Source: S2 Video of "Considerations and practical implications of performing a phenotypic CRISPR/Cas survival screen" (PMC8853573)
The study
The authors build a human cell line, DIE (DUX4-Inducible Expression), from an adherent diploid clone of the leukaemic line KBM7. It carries a DUX4 transgene that doxycycline switches on through the rtTA3 activator. They use it for a genome-wide CRISPR/Cas9 knockout survival screen.

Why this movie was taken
It is one of three movies used to characterise the line (KBM7 with doxycycline, DIE without, DIE with 100 ng/ml). By file order and caption this is DIE cells without doxycycline; no label in the frames confirms the treatment, so it should be treated as not certain. Live confocal imaging, single panel: transmitted light in grey, AnnexinV-Alexa Fluor 488 in green, a marker of apoptosis added to the medium. The methods also mention propidium iodide, but no separate colour for it is evident in the frames supplied. The caption gives 12 hours of imaging; the file has 50 frames, so about 15 min apart if evenly spaced. No clock or scale bar.

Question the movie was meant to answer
Do the cells' AnnexinV staining and shape change over the imaging period, and if so when and in which cells?

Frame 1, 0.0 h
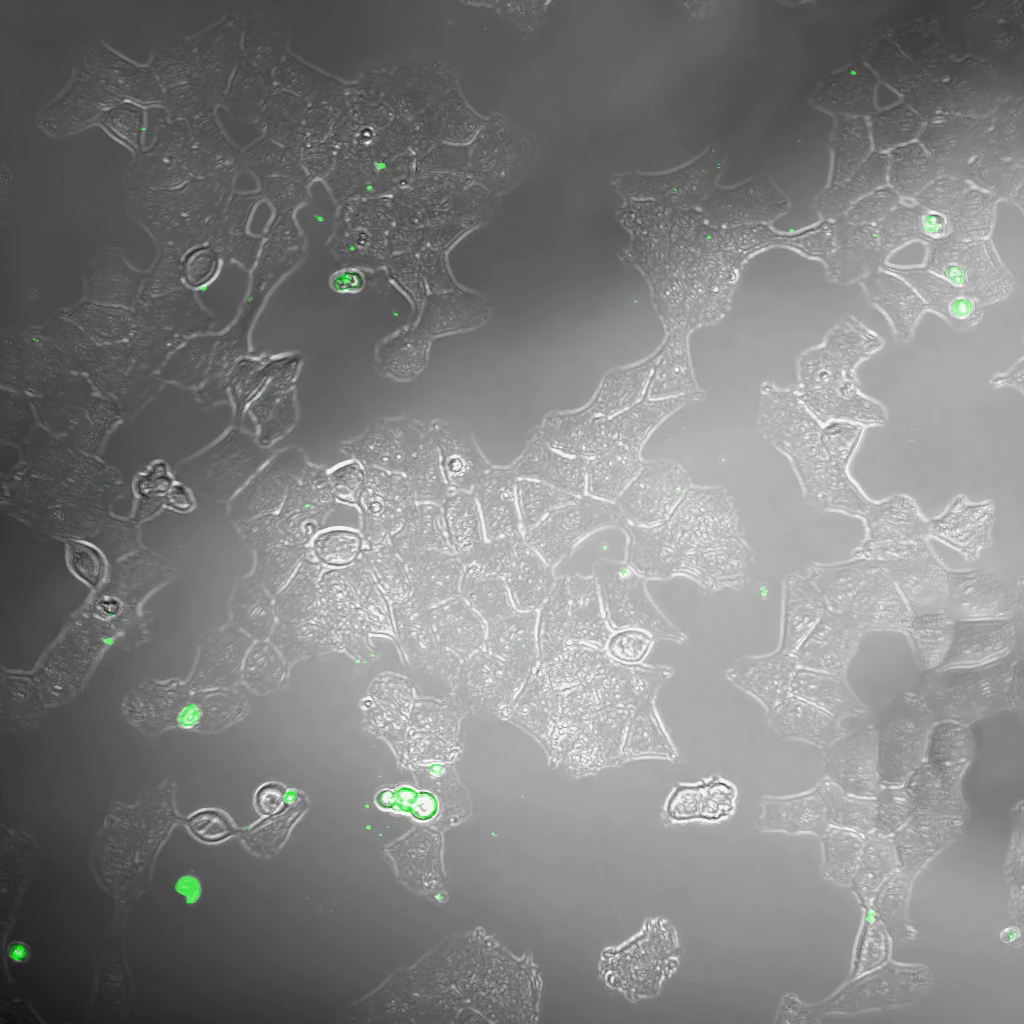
These are adherent human cells derived from the leukaemic line KBM7, carrying a DUX4 transgene that rtTA3 transcribes only when doxycycline is bound. DUX4 is a transcription factor of the early embryo, and its expression is toxic to many human cell types. This is probably the no-doxycycline control, so it asks whether uninduced cells stay healthy or whether leaky DUX4 kills some of them.

AnnexinV reads out membrane state. Living cells use flippases to keep phosphatidylserine on the inner leaflet; in apoptosis, caspases inactivate flippases and activate a scramblase, exposing the lipid to AnnexinV. A ruptured cell also stains, so AnnexinV alone does not prove apoptosis.

At the start, most cells are viable by this measure: they lie flat and spread in joined islands with angular borders and thin extensions, and are AnnexinV-negative. Open substrate between islands leaves room to spread or divide. A small minority is already positive, mostly compact, rounded cells such as the bright cluster below the central island, alongside small stained specks that are probably fragments of dead cells. This is background death that predates filming. Several other rounded or lens-shaped cells exclude AnnexinV; they may be entering division or loosely attached, so rounding alone does not mark death here.

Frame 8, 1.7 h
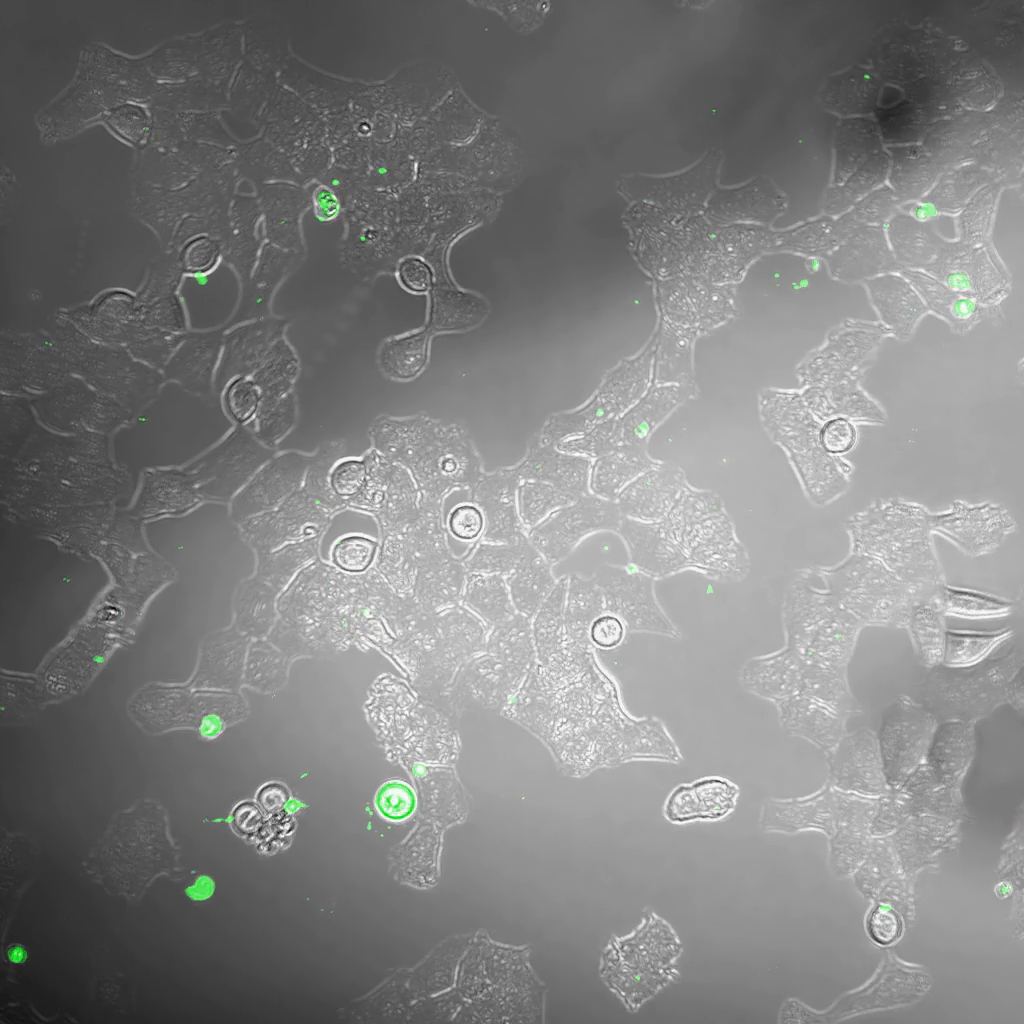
Most uninduced cells remain AnnexinV-negative while individual cells change shape. In the central island and the islands to its right, several spread cells contract into smooth spheres, still unstained. This fits mitotic rounding, in which cortical actomyosin tension and osmotic pressure make a sphere. One cell on the left already completes such a cycle: a lens-shaped cell constricts by about 15 min into two equal joined bodies, which flatten into the island by 1.0 h. That is probably cytokinesis followed by daughter re-spreading. A lobed cell or group beside it also flattens within about an hour, so at least some rounding ends in survival. The newer spheres have not divided, so detachment or stress remains possible for them.

The bright "cluster" I described earlier was probably one blebbed, dying cell: within about 15 min its lobes give way to a single swollen, AnnexinV-rimmed sphere, which then persists. Membrane failure and water entry (secondary necrosis) would explain this.

Nearby, a spread cell beside two rounded ones shrinks into a mass of blebs from about 1.5 h. It is probably starting apoptosis, with actomyosin contraction driving the blebs, yet most of its surface is unstained, so its shape has changed before detectable AnnexinV binding.

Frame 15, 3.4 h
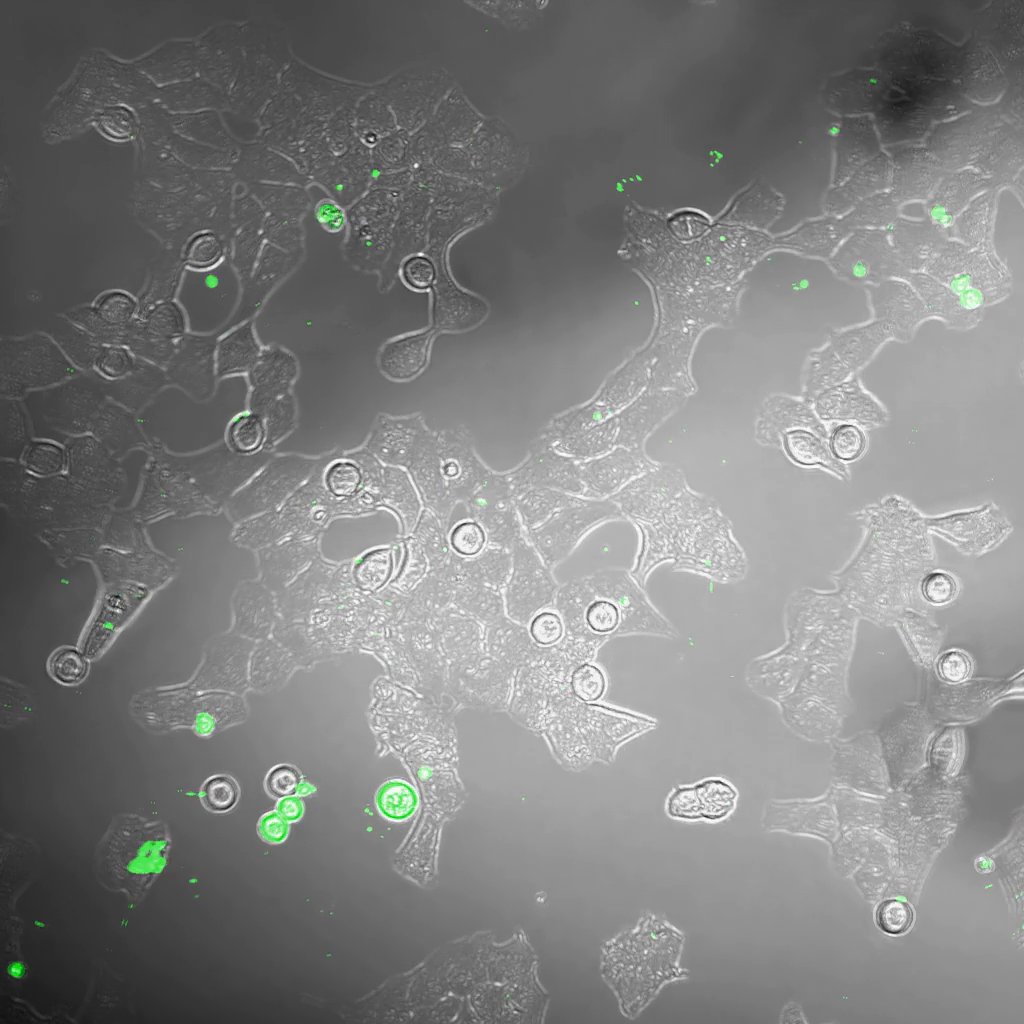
The blebbing cell now becomes AnnexinV-positive. Phosphatidylserine exposure starts on part of its surface by about 2.0 h and covers most of the blebs by 2.2 h, so staining trails the shape change by roughly half an hour. By 2.9 h the blebs have given way to two smooth, AnnexinV-rimmed spheres, probably swollen as the membrane failed. This supports apoptosis followed by secondary necrosis. Its two rounded neighbours stay unstained, so death does not spread on contact here.

More spread cells round up without binding AnnexinV, including two in the lower central island and two that retract in the right-hand island. A bar crosses one of the lower central spheres by 2.9 h, and another crosses a lens-shaped cell at the left edge of the upper-right island; these are probably metaphase plates, which supports mitosis. Several earlier spheres, however, have stayed round for the whole 1.7 h without visibly dividing. Human mitosis often takes about an hour, so mitotic delay, perhaps from imaging stress, would fit; loosened adhesion remains possible where no plate shows.

At lower left, a stained corpse spreads irregularly over a flat cell, perhaps breaking up there or being engulfed.

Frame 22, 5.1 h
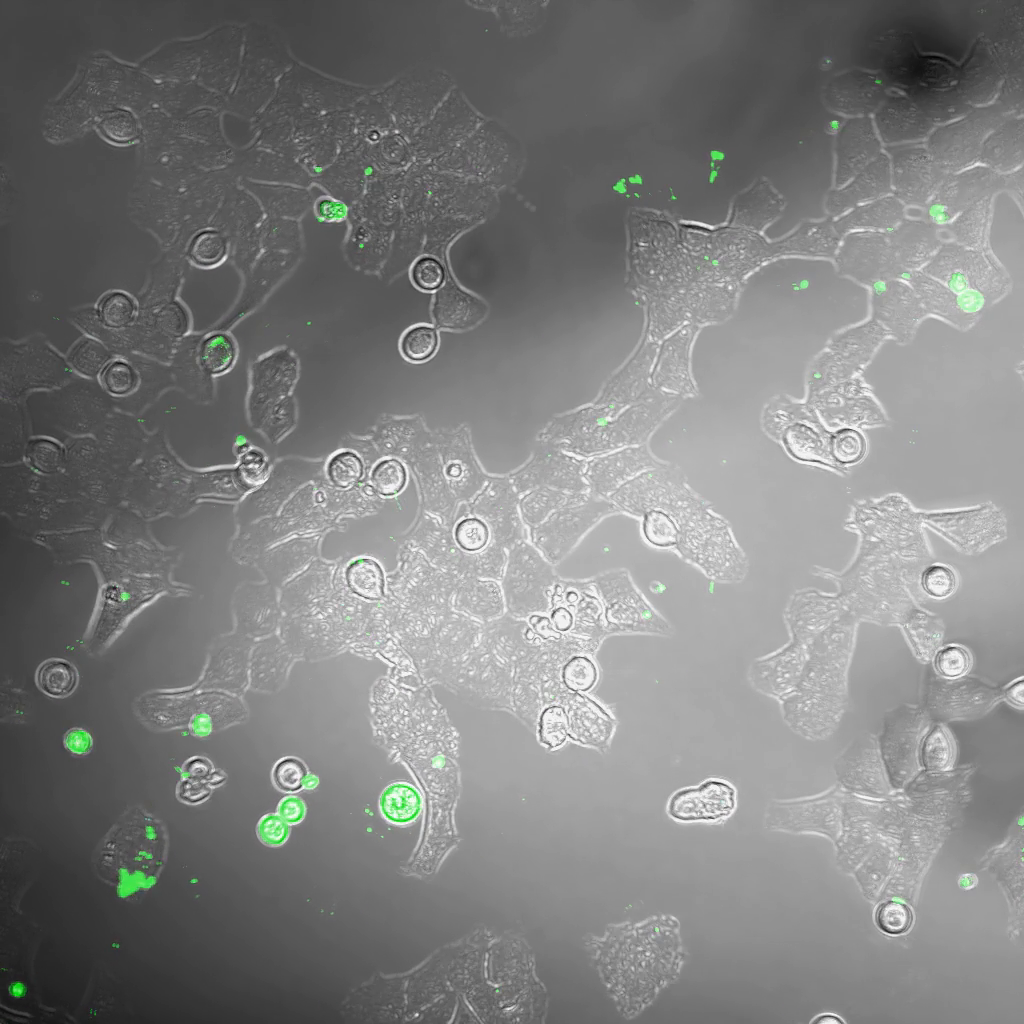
Uninduced cells now leave the rounded state mainly by dividing, and blebbing often follows the split. On the left edge of the right-hand upper island, the lens-shaped cell with a probable metaphase plate becomes a doublet at about 4.7 h and flattens by 5.1 h, so mitotic rounding explains at least some spheres.

Two spheres in the lower central island exit more violently. One constricts at the waist at 3.9 h, turns into irregular lobes by 4.2 h and is two rounded, ruffled bodies by 4.7 h. The other, which carried a probable plate, is a figure-of-eight at 4.9 h and a cluster of blebs by 5.1 h. Cleavage comes before the blebs in both, so cortical activity in separating daughters is likelier than a failed exit. Beside the earlier corpses, a cell rounded for over 4 h turns two-lobed at 4.7 h, then irregular. In the left-hand island, a sphere with stained specks at its edge becomes lobed at 4.9 h. All are still largely AnnexinV-negative, so these two may be dividing or dying; DNA is not marked.

More cells round up, while a contracted, two-lobed cell at left re-extends by 4.9 h. A stained particle reaches another left-hand cell before it rounds, so that cell's patchy signal is probably adhering debris. The new bright sphere at far left drifted in already dead.

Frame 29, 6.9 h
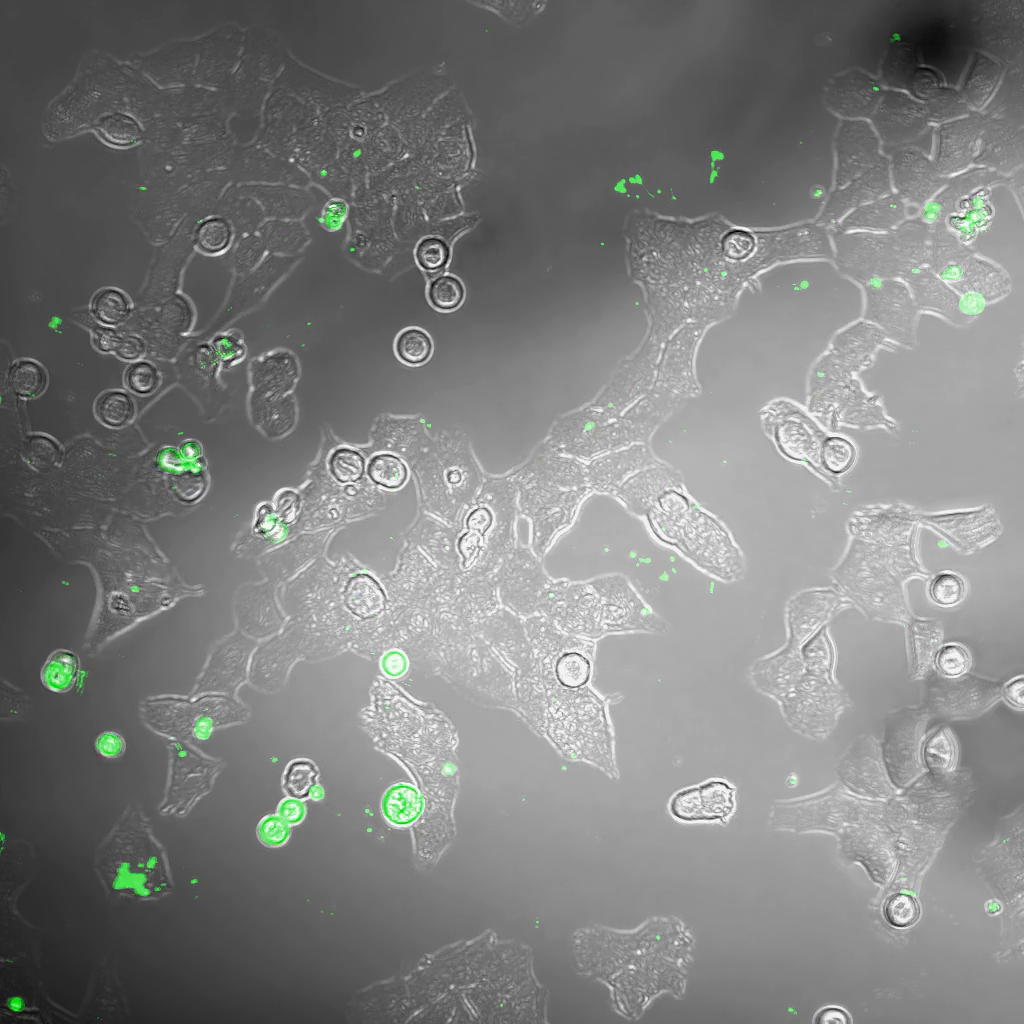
Several uninduced cells now die in the same order, contraction and blebbing then AnnexinV binding, but the interval varies from about 15 min to over an hour. The cell bridging the central island and its lower tongue blebs by 5.4 h, stains by 5.9 h and is a smooth, AnnexinV-rimmed sphere by 6.4 h. A spread cell at the central island's upper-left edge blebs at 6.6 h and stains by 6.9 h. One in the upper-right island, already contracting at 5.9 h and blebbed at 6.1 h, stains only by 6.9 h. These flat cells die without a long rounded phase. Two others die from it: the long-rounded cell at far left, which blebs by 5.9 h and stains by 6.4 h, and the left-hand cell that turned lobed at 4.9 h, whose main lobe is AnnexinV-rimmed only at 6.1 h. In that cell, division or blebbing was followed by a slow commitment to death.

Blebbing is not always fatal. The blebbed daughters in the lower central island flatten, unstained, by about 5.6 h, the lobed cell near the corpses re-spreads, and its neighbour, rounded since the start, becomes two-lobed at 5.9 h and then loosens without staining. Violent cortical activity during mitotic exit would fit. More ordinary division continues: a lower-tip sphere is a doublet at 5.4 h and flattens, and a mid-island sphere that showed a probable plate at 5.9 h is two-lobed by 6.9 h. Death is still scattered; imaging stress, mitotic failure or leaky DUX4 could each contribute.

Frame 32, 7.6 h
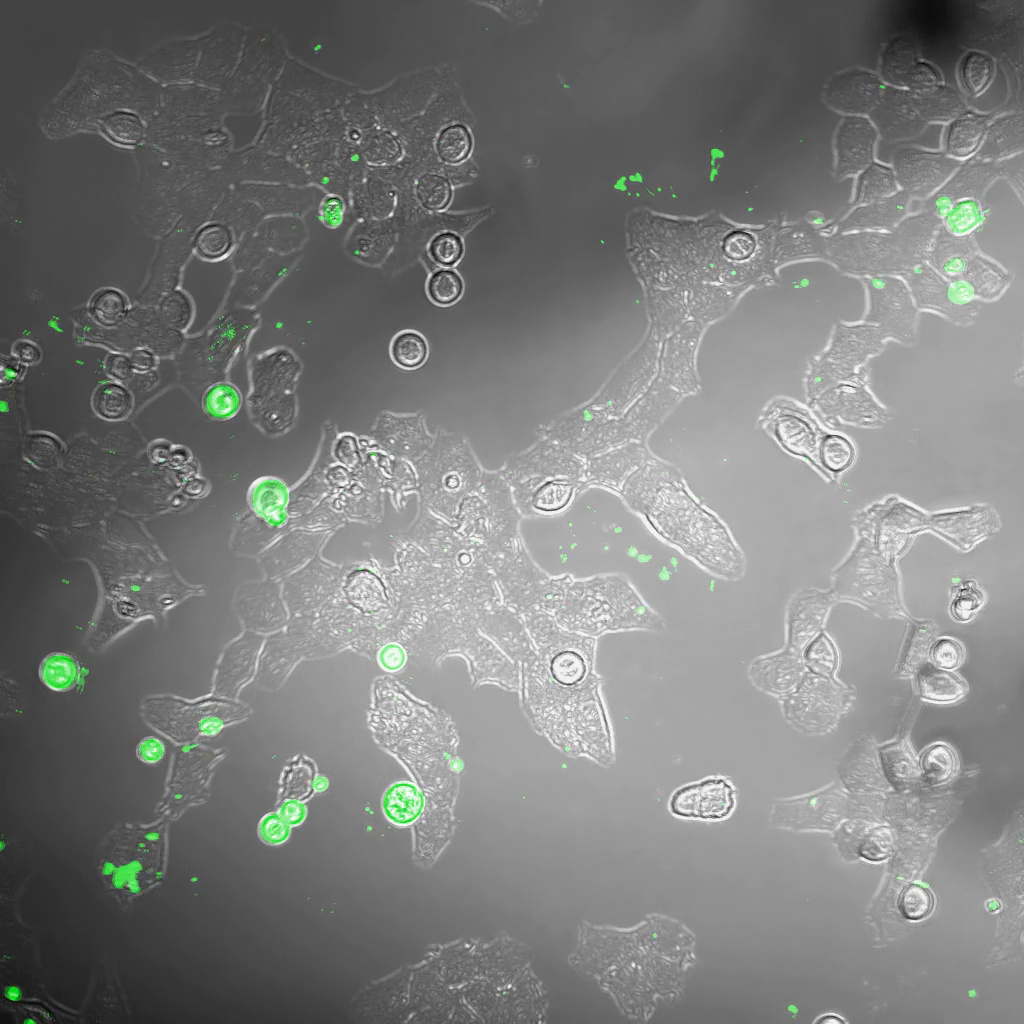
Uninduced cells now show both mitotic outcomes and death side by side. Left of centre, a long-lived sphere becomes a smaller doublet by 7.1 h and stays paired, while the older doublet beside it flattens. This fits division followed by daughter re-spreading. Bars across unstained spheres in the upper islands, probably metaphase plates, support mitosis as a cause of rounding, and new cells round up there.

Exit is again violent. Two spheres at the top of the central island, one of them crossed by a probable plate at 6.9 h, become irregular at 7.1 h and bleb by 7.3 h. A sphere in the right-hand island, round for about four hours, is a figure-of-eight at 7.3 h and only then lobed, so its blebbing follows cleavage. One at left blebs without an obvious split. All are largely AnnexinV-negative and undecided. The two-lobed cell mid-island re-spreads. So does a left-hand cell carrying stained patches, which supports adhering debris rather than death.

The dying cell at the central island's edge swells within 45 min into an AnnexinV-rimmed sphere, probably secondary necrosis; the upper-right one is now heavily stained. A stained blebbed corpse at left vanishes as a bright sphere appears nearby, probably the same corpse, swollen and displaced.

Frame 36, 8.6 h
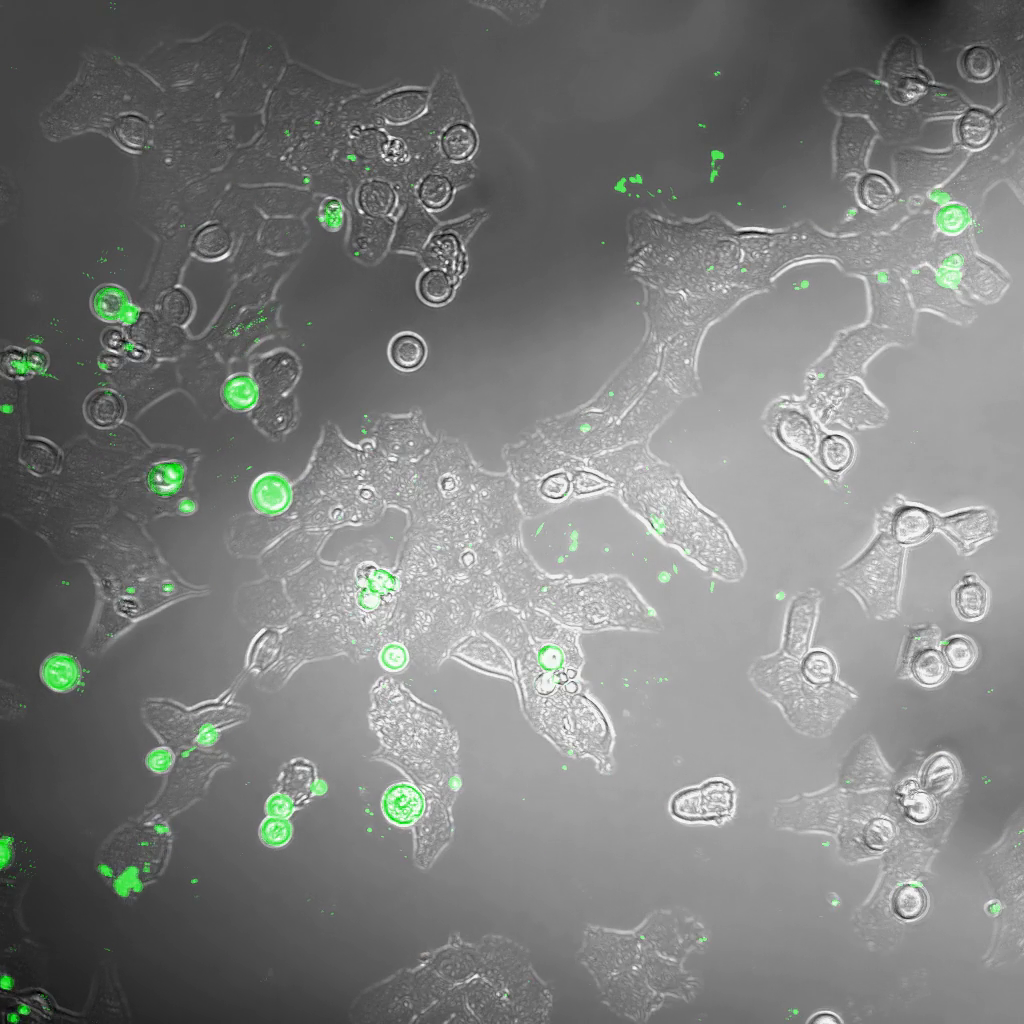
Mitotic-looking rounding now ends in either division or death, and blebbing alone does not predict which. In the upper bridge between islands, the sphere with a probable metaphase plate becomes a doublet by 8.1 h and flattens by 8.6 h. The lens-shaped cell at the central island's right edge also becomes a pair, so normal division continues.

Of the blebbing cells I left undecided, those at the top of the central island re-spread unstained by 8.1 h and the right-hand one smooths without staining, while the left one binds AnnexinV from 7.8 h and condenses into a rounded corpse. A mid-island cell blebs at 7.8 h and stains by 8.3 h. The lower-island sphere goes from blebs to staining within about 15 min, as does a rounded cell at far left, so the half-hour delay is not fixed. Perhaps caspases were already active during prolonged rounding.

A corpse beside the central island draws in its side lobe and becomes one sphere, consistent with swelling. New unstained blebbing in both upper islands means more fates are pending.

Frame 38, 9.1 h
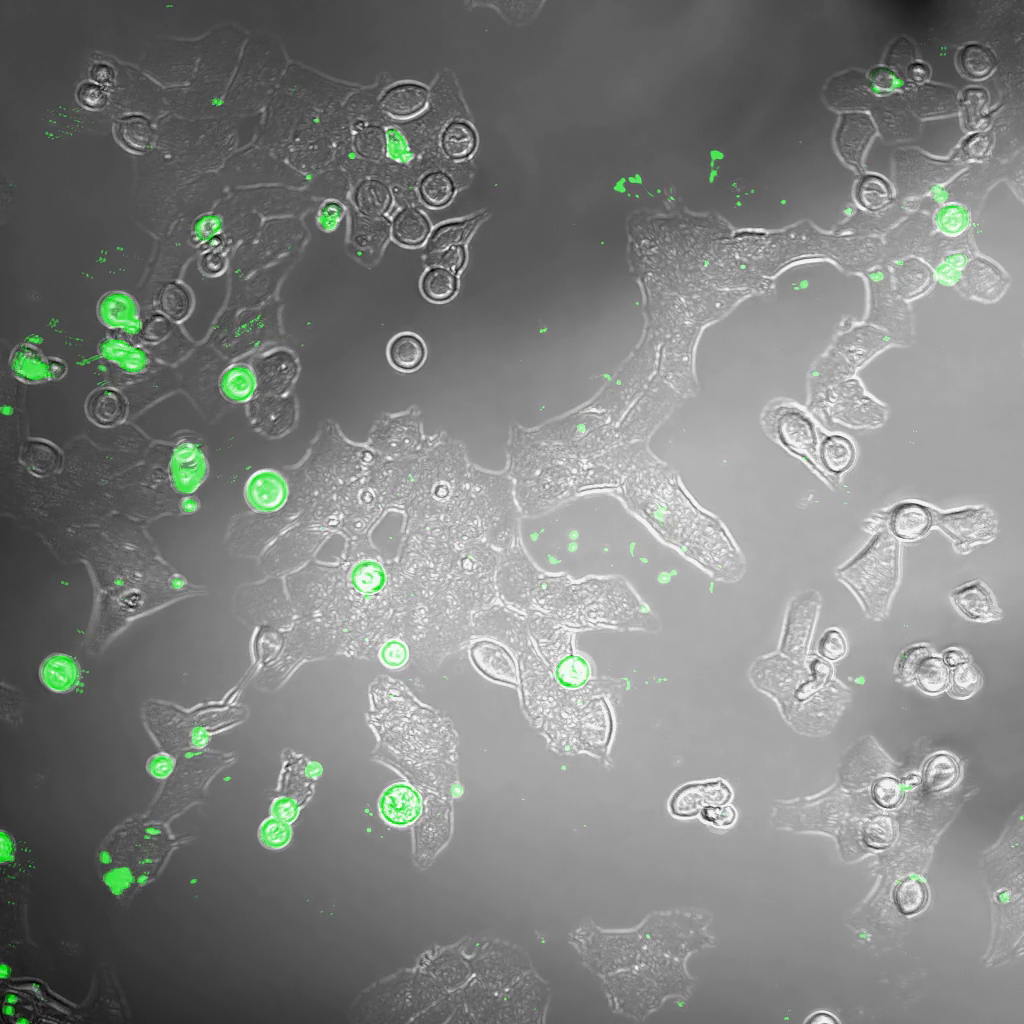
Blebbing cells again diverge, and more of them now commit to death. In the upper-left island, a blebbing cell binds AnnexinV by 8.8 h and is heavily stained by 9.1 h. A sphere at that island's lower edge, smooth and unstained since filming began, fragments into blebs by 8.8 h and stains on one lobe by 9.1 h. It therefore stayed round for over eight hours and then died within about half an hour, which mitotic arrest or lost adhesion could explain. In the left-hand island, a flat cell in the patch where an earlier doublet had re-spread blebs beside a corpse and is stained by 8.8 h, so re-flattening does not guarantee survival there. One in the upper-right island also becomes partly positive. By contrast, the blebbed cell at the upper-left island's right edge smooths and stays unstained.

In the central and lower islands, the two stained, blebbed corpses each become a single AnnexinV-rimmed sphere within half an hour, as swelling after membrane failure would produce.

Division continues: the doublet at the central island's right edge flattens into the sheet, and an upper-right sphere becomes a probable new pair. Meanwhile, a spread cell at the upper-left tip contracts directly into blebs, and several right-hand cells turn lobed, all still largely unstained and undecided.

